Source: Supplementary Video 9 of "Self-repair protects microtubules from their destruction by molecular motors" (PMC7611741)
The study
The authors use purified proteins in vitro, without cells, to study how moving molecular motors and the microtubules they act on affect each other. In gliding assays, motors are fixed to the glass of a flow chamber and propel microtubules along the surface when ATP is added.

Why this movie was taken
It compares gliding on yeast (Saccharomyces cerevisiae) dynein in two conditions, side by side: left, without free tubulin; right, with unlabelled free tubulin dimers (14 µM) in solution. The microtubules have a central part of GDP-tubulin and short GMPCPP-tubulin caps at both ends. Signal (greyscale) is fluorescent tubulin in the microtubules (20% labelled); motors and free tubulin are not labelled. Epifluorescence, 20x objective, one image every 5 s for 15 min; the printed clock runs from 00:00 to 15:00 min:s, with time 0 at ATP addition. Scale bar 100 µm. The panels do not name the motor; dynein is taken from the movie legend.

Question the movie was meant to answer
What happens to the microtubules over time during gliding on dynein, and does it differ between the two conditions?

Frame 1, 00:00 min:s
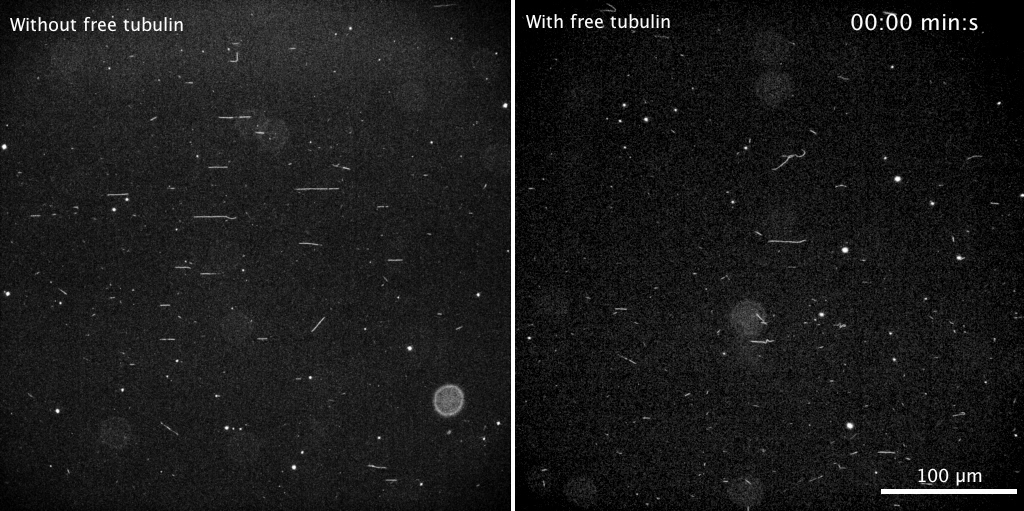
Yeast dynein, bound to the glass and unseen, holds microtubules by its microtubule-binding domains; with ATP each motor steps toward the minus end, so the filament should be pushed along plus end first. The filaments are metastable. Their GDP-tubulin core would depolymerise rapidly from a bare end, and the GMPCPP-tubulin caps prevent this because they barely depolymerise. Losing a cap, or breaking the core, would expose GDP-tubulin and should destroy the filament. The experiment therefore asks whether the motors' working forces harm the lattice they walk on, and whether free dimers, which could fill lattice gaps, change the outcome. At 14 µM they might also support growth from the ends, though unlabelled additions would be invisible.

At ATP addition, both chambers hold intact-looking microtubules, the longest about 30 µm, among many short pieces. Without free tubulin, most long filaments lie straight and parallel, probably aligned by flow during loading and then held by dynein. A few are bent, and some show gaps, which could be weakly labelled stretches, breaks or neighbours lying end to end. The chamber with free tubulin starts with fewer long filaments, so each must be compared with its own start. Caps cannot be told from cores, and one frame cannot show gliding.

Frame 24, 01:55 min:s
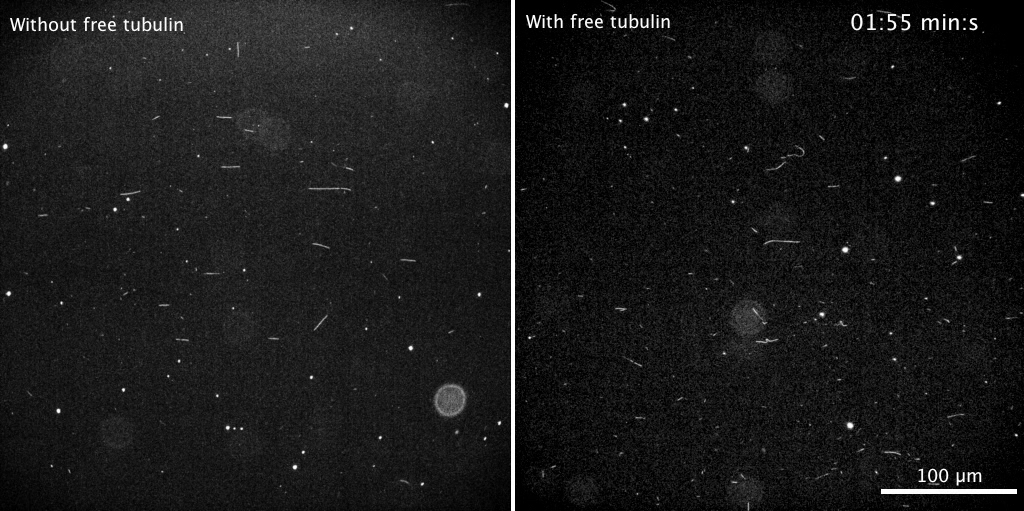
Dynein is now gliding the microtubules in both chambers, and without free tubulin destruction is already widespread: about a third of the filaments longer than 8 µm are gone. There, many aligned filaments advance along their own axes by 8–9 µm, roughly 70–80 nm/s, and an L-shaped one straightens as its tail follows its tip through the corner, so motors rather than flow move them. With free tubulin, the long filaments advance only about half as far.

One roughly 30 µm filament without free tubulin, bent at its front at the start, shortens from that leading end while its rear keeps gliding; it halves by 00:40 and is a stub at 01:00. Loss speeds up from about 0.3 to 0.8 µm/s, as expected for uncapped GDP-tubulin; bleaching or detachment would not give this one-ended shortening. Its cap was probably lost or the lattice broke near the front, but motor force is not yet proven as the cause. Two others, 12–13 µm long, also shorten from their leading ends and shrink to specks within about 30 s. The longest survivor carries its gap along unchanged, arguing against a break with bare GDP ends. No comparable loss of a long filament is seen with free tubulin.

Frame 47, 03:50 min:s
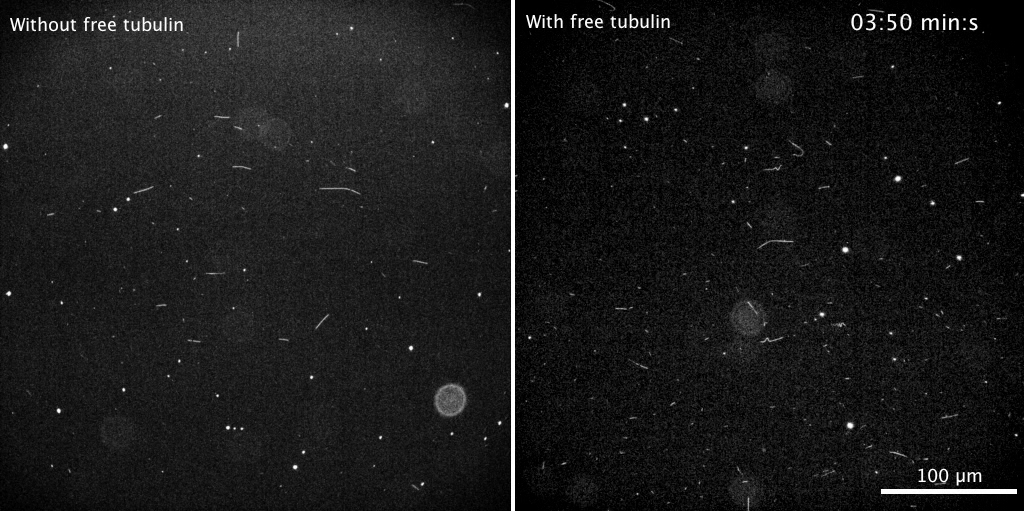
Without free tubulin, dynein-driven gliding goes on and the GDP core of another microtubule collapses, this time from the rear. A filament about 12 µm long glides intact until 02:35. Its trailing end then races forward at roughly 0.4 µm/s, several times faster than gliding, while its front keeps creeping ahead at near its gliding pace; a stub remains at 03:05 and it is gone by 03:15. Since dynein should make the trailing end the minus end, the rear cap or nearby lattice probably failed, so destruction is not confined to the leading end. Motor damage and spontaneous cap loss both remain possible.

Most long neighbours survive; the longest still carries its gap and steers along its bent front at about 65 nm/s. Some parallel filaments creep the opposite way, again excluding flow.

With free tubulin, the straightest long filament glides on at a similar length and curves at its front. The curled neighbour proves to be separate filaments that lay across each other and have glided apart, each keeping its length, so nothing broke. One of them buckles into a kink near its rear, probably where a stretch is held while motors push, and it too stays whole.

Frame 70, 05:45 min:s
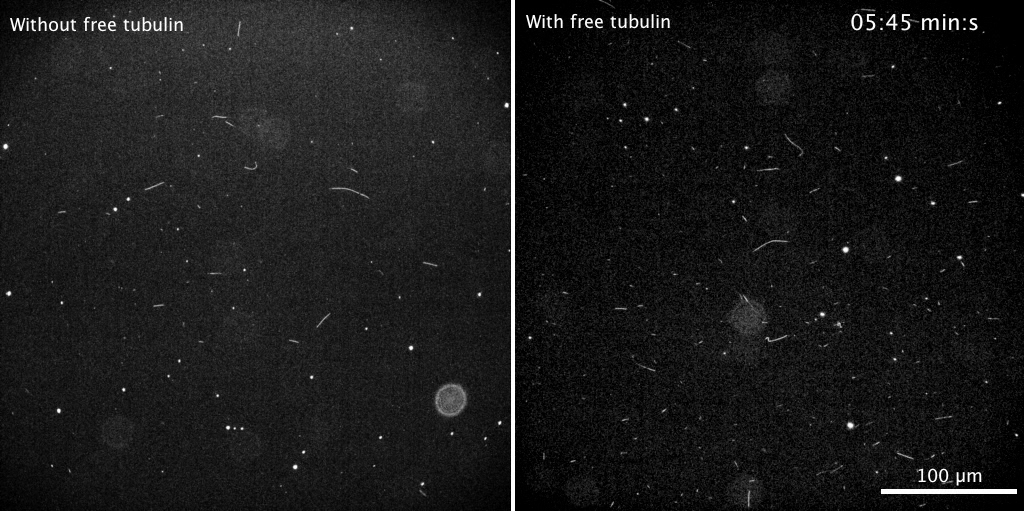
Without free tubulin, dynein now bends a microtubule hard without destroying it. The rear of one filament about 13 µm long keeps gliding at roughly 75–80 nm/s while its leading part turns, first into a small hook by 04:50, then into a U only a few micrometres across. Thermal energy rarely bends so stiff a polymer this tightly, so motors behind are probably pushing a tip that is deflected or briefly held. The length looks about unchanged, so strong curvature alone has not triggered GDP-core collapse within this time.

A straighter filament, about 9 µm long and intact at 05:25, loses its leading 5–6 µm in about 10 s, as GDP-tubulin depolymerising from the front would. The loss stops at a faint gap in the filament, and the piece behind it, about 4 µm, glides on. The gap may therefore mark a join between two capped filaments or a stable GMPCPP segment. The longest filament still glides at about 65 nm/s with its own gap.

With free tubulin, a hooked and a kinked filament straighten as they glide, and the longest moves at about half that speed without obvious shortening.

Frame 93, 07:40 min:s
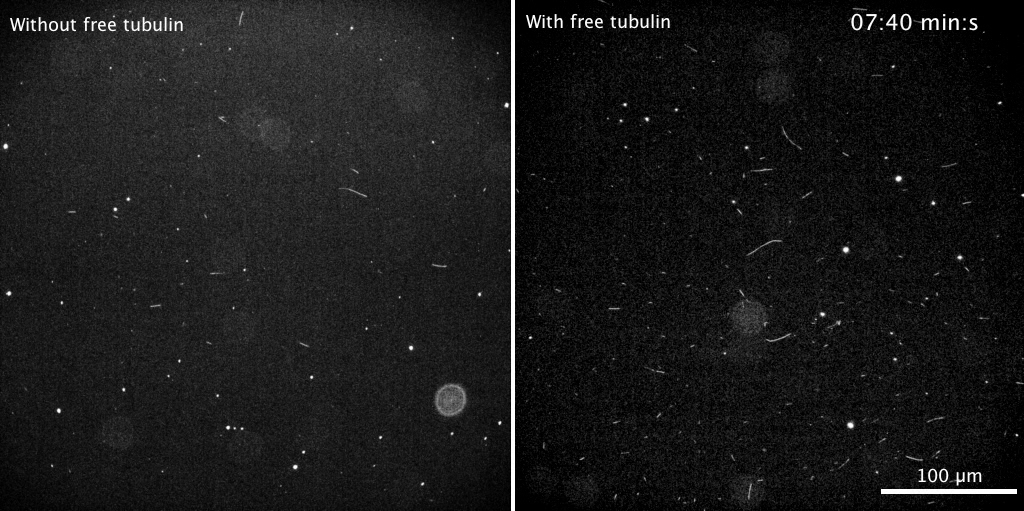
Without free tubulin, several dynein-driven microtubules lose their GDP cores in this interval, mostly from the leading end. The U-bent filament first relaxes, its tip swinging outward into an S at nearly full length by 06:25; only then does it shorten from that tip, and it is gone by 06:55. It thus collapsed after its tightest bend had opened, so bending may have weakened it but was not the immediate trigger. A fairly straight filament about 15 µm long starts shrinking at about 06:05, is less than half as long at 06:25, then is lost. Another, about 14 µm long, keeps its length until 07:00 and vanishes by 07:35, about 0.3 µm/s or more. This delay followed by rapid loss fits a cap or lattice failure releasing unstable GDP-tubulin.

The longest filament loses its whole leading segment, shortening from roughly 30 to 22 µm in about 10 s after 06:35, and the loss stops at the gap it has carried since the start. The part behind then keeps its length. As in the 9 µm filament, the gap acts as a barrier, so a join between two capped filaments or a stable GMPCPP segment is likely. Other survivors glide at about 60 nm/s.

With free tubulin, the longest filament glides at roughly 40–50 nm/s without clear shortening, and a kinked one straightens. No comparable collapse is visible, although protection and slower motor wear remain inseparable here.

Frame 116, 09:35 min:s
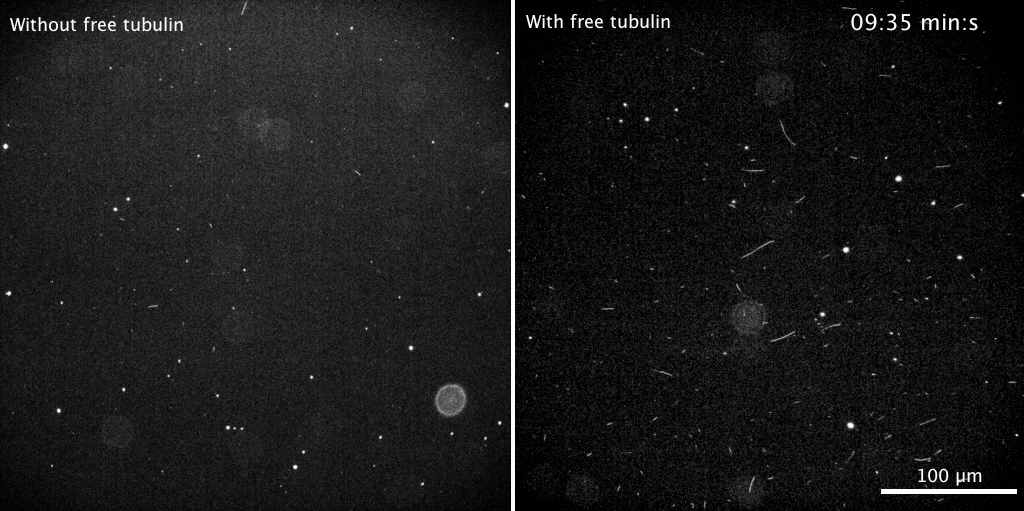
Without free tubulin, GDP-core collapse has now removed nearly all the long microtubules. The longest survivor still measures about 21 µm at 08:00. By 08:05 its rear 7 µm, which had looked dimmer, is gone; the new trailing end then runs forward at roughly 0.4–0.7 µm/s while the front keeps gliding, leaving a 6–7 µm piece at the leading end at 08:20 and nothing by 08:35. The first step is faster than the one-ended shortening seen in other filaments, so the lattice probably broke at an internal site and exposed GDP-tubulin there. The front end, which was left at the old gap, was not where this collapse began, which agrees with a stable stop there.

A filament about 11 µm long behaves similarly at its front: a break-like gap lies behind its tip at 08:00–08:05, about 6 µm is gone 5 s later, and the rest by 08:25. Several shorter ones are lost by 09:35. A survivor near the edge still glides at about 60 nm/s, so dynein remains active, while another barely creeps.

With free tubulin, the same set of long filaments persists. The longest straightens at about 40 nm/s with little length change, and two bent neighbours straighten too. Dimers may be repairing the lattice or keeping ends capped or regrowing; these images cannot separate those routes, and slower gliding may also contribute.

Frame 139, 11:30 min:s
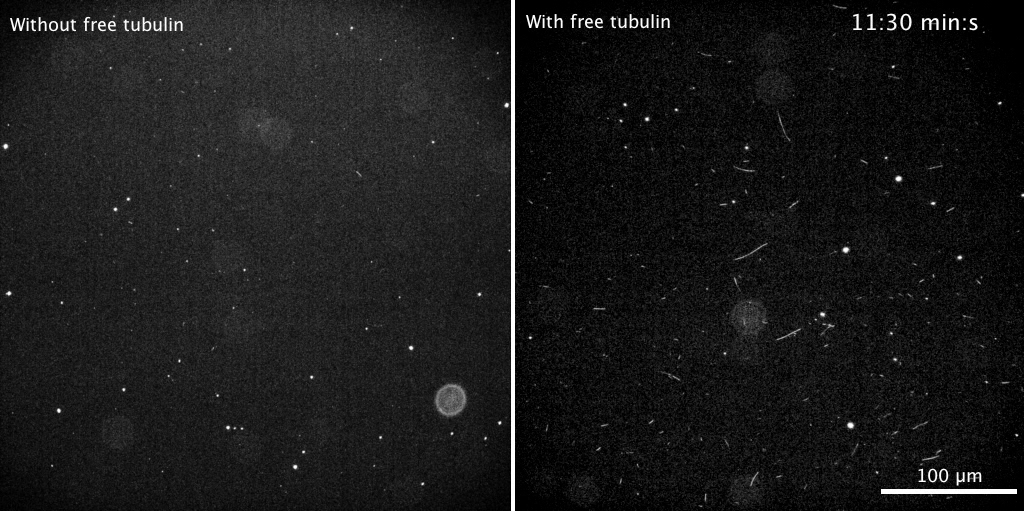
Without free tubulin, the population is nearly exhausted, leaving dynein little polymer to transport. Two of the last filaments collapse from their leading ends. One at the field edge, about 11 µm long, glides partly out of view, but from 10:20 its leading tip draws back into view at about 0.4 µm/s while its rear stays, and it is a speck by 10:35; it depolymerised rather than gliding away. Another, about 7 µm long at 09:55, keeps most of its length until 10:45 and is gone by 11:00, fitting the same delay followed by rapid loss. The clearest remaining filament, about 6 µm long, survives while barely moving. Low strain may spare it, or it may be mostly stable cap. A few remnants only 2–3 µm long still glide, so the motors have not failed.

With free tubulin, dynein keeps gliding several 15–26 µm filaments at about 40–50 nm/s, without visible loss. The longest advances 5–6 µm along its axis at unchanged length, while a parallel neighbour moves the opposite way and a curved one straightens. Some short filaments form forks, more likely by crossing than branching or splitting. Near-constant lengths show no visible net loss, but hide any unlabelled growth; preservation still fits lattice repair, end protection or gentler transport.

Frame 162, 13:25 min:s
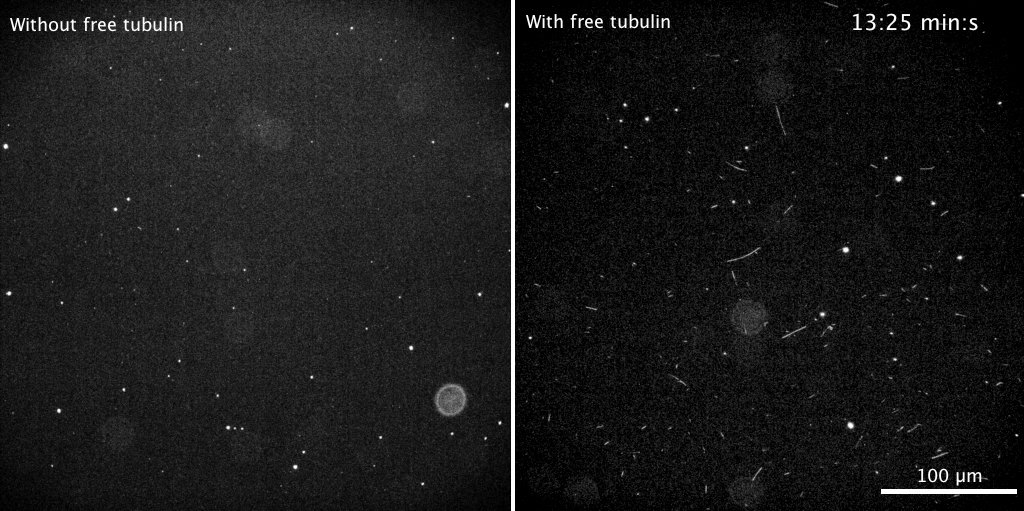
Without free tubulin, the last clearly recognisable long microtubule is now lost. This filament, about 6 µm long, had barely been moving. It is whole at 11:55 and entirely absent at 12:00. The end-driven collapses seen earlier left shrinking stubs for 10 s or more, so this all-at-once loss fits release from the glass, or breakage at several sites, better than depolymerisation from one end. What dynein has left to carry is a handful of remnants 2–3 µm long, which still glide at about 55–75 nm/s among many specks that do not move. Their persistence while the longer filaments fell apart suggests that they are largely stable GMPCPP-tubulin, although the label cannot show this. Dynein is therefore still active, and it is the unstable GDP polymer that has run out.

With free tubulin, dynein keeps working on intact filaments. The longest, about 26 µm, advances roughly 6 µm, near 50 nm/s, while a parallel one of about 20 µm glides the opposite way at 40–45 nm/s; neither visibly shortens. Their continued transport shows that preservation is not due to inactive motors. By now they have travelled far enough that slower gliding alone looks a weaker explanation, leaving lattice repair or end protection by dimers more likely, though still not distinguished.

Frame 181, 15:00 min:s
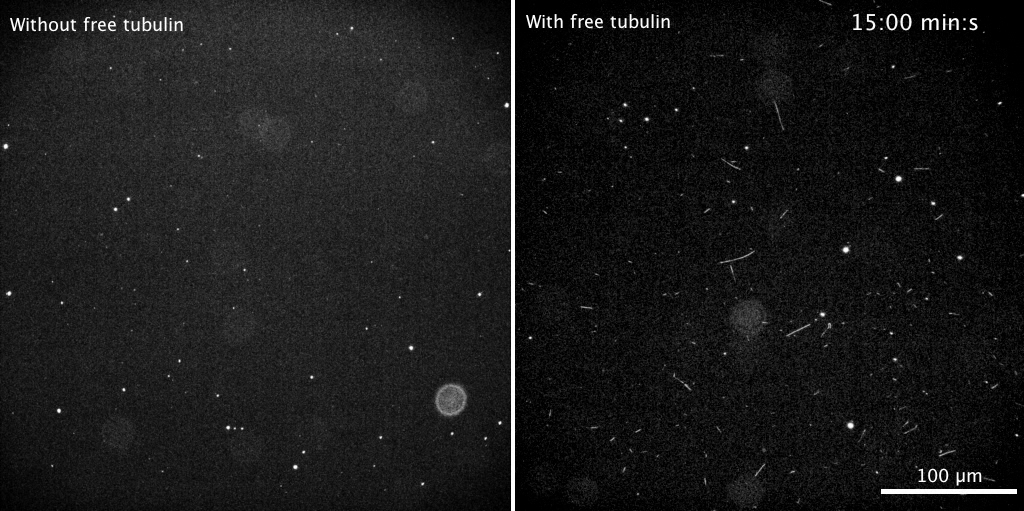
Without free tubulin, the system has reached its endpoint: no long microtubule remains. Most bright specks stay in place, so they are probably surface-bound aggregates or stuck fragments, but at least three remnants of 2–3 µm have kept gliding at about 55–75 nm/s through this interval. Dynein has thus not worn out; it now carries only short pieces, probably the GMPCPP-tubulin ends left after the GDP cores depolymerised.

With free tubulin, dynein still transports intact filaments. The longest slides about 5–6 µm along its slight curve, near 50–60 nm/s, and its labelled length stays at about 26 µm. The parallel one moves the opposite way at roughly 35 nm/s, and another of about 21 µm advances 4–5 µm; neither visibly shortens.

At these speeds, the preserved filaments have probably each travelled about 40 µm since ATP addition. Without free tubulin, about half of the long filaments were lost by roughly 05:30, after no more than about 20 µm of gliding, so slower gliding cannot explain the survival. Free dimers therefore preserve these metastable microtubules, probably by refilling motor-damaged lattice, by supporting growth at exposed ends, or both. Without a matched chamber lacking ATP, the movie alone cannot separate motor damage from spontaneous cap loss.

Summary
Surface-bound yeast dynein steps along microtubules and so pushes them over the glass. The filaments are metastable: GMPCPP-tubulin caps hold an unstable GDP-tubulin core, so a lost cap or a broken lattice can release rapid depolymerisation. Without free tubulin, filaments glide at about 60–80 nm/s, and individual ones collapse after variable delays, usually from the leading end. About a third of the long ones are lost within two minutes, including one of 30 µm that is a stub at 01:00; another collapses from its trailing end by 03:15. A tightly U-bent filament first opens into an S and then disappears by 06:55. The longest loses its leading segment just after 06:35, back to a gap it had carried throughout, and is destroyed from its rear between 08:00 and 08:35. The last long filament vanishes all at once at 12:00, leaving immobile specks and a few 2–3 µm remnants that still glide at 15:00. With 14 µM free tubulin, dynein transports filaments at about 35–50 nm/s throughout. The long ones straighten or curve and keep nearly constant labelled length; the longest still measures about 26 µm at 15:00.

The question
The movie clearly answers what happens: microtubules gliding on dynein without free tubulin are progressively destroyed, whereas with free tubulin the long ones persist and keep gliding. The frames at 03:50, 07:40 and 11:30 show the divergence, and 15:00 shows the endpoint. The initial populations differ, but comparing each chamber with its own 00:00 frame leaves the contrast strong. The study's companion movie on kinesin-1 shows the same divergence, and in another taxol- or GMPCPP-stabilised filaments glide for 15 min without comparable loss.

The cause is answered only partly. Lattice damage by stepping motors, with free dimers repairing it, fits well. Spontaneous cap loss and end stabilisation or regrowth remain possible, because no chamber without ATP is shown and dimer incorporation is invisible. In another study with kinesin-1 and no free tubulin, half of the gliding capped filaments were lost in about 14 min, whereas 85% survived 30 min on motors locked by AMPPNP (PMC13159159), so stepping probably matters here too. One field per condition also gives no measure of variability.

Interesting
First, collapse follows a delay and usually starts at the leading end: at least ten collapses do so and only two run from the rear. With dynein the leading end should be the plus end, so its cap may fail more often, or the tip may take more strain from pushing and bending. In the longest filament, 7 µm vanished within 5 s, which suggests a break inside the lattice. The sequence is clear, but the cause is uncertain. Differently labelled caps and cores, imaged at varied dynein density with and without ATP, would locate the first failure.

Second, gliding is slower with free tubulin, roughly 40–50 against 60–80 nm/s. Free dimers might compete for dynein's microtubule-binding domains, or the chambers might differ in motor activity or density. I am fairly sure of the difference here, but not of its cause. Titrating tubulin over stable GMPCPP microtubules in one chamber would test it.

Third, labelled length stays nearly constant with free tubulin. Extensive core loss followed by unlabelled regrowth would shorten the labelled part, so failures are probably prevented or stopped early. I am moderately confident, given the resolution. Free tubulin in a second colour would distinguish patches within the lattice from extensions at the ends.

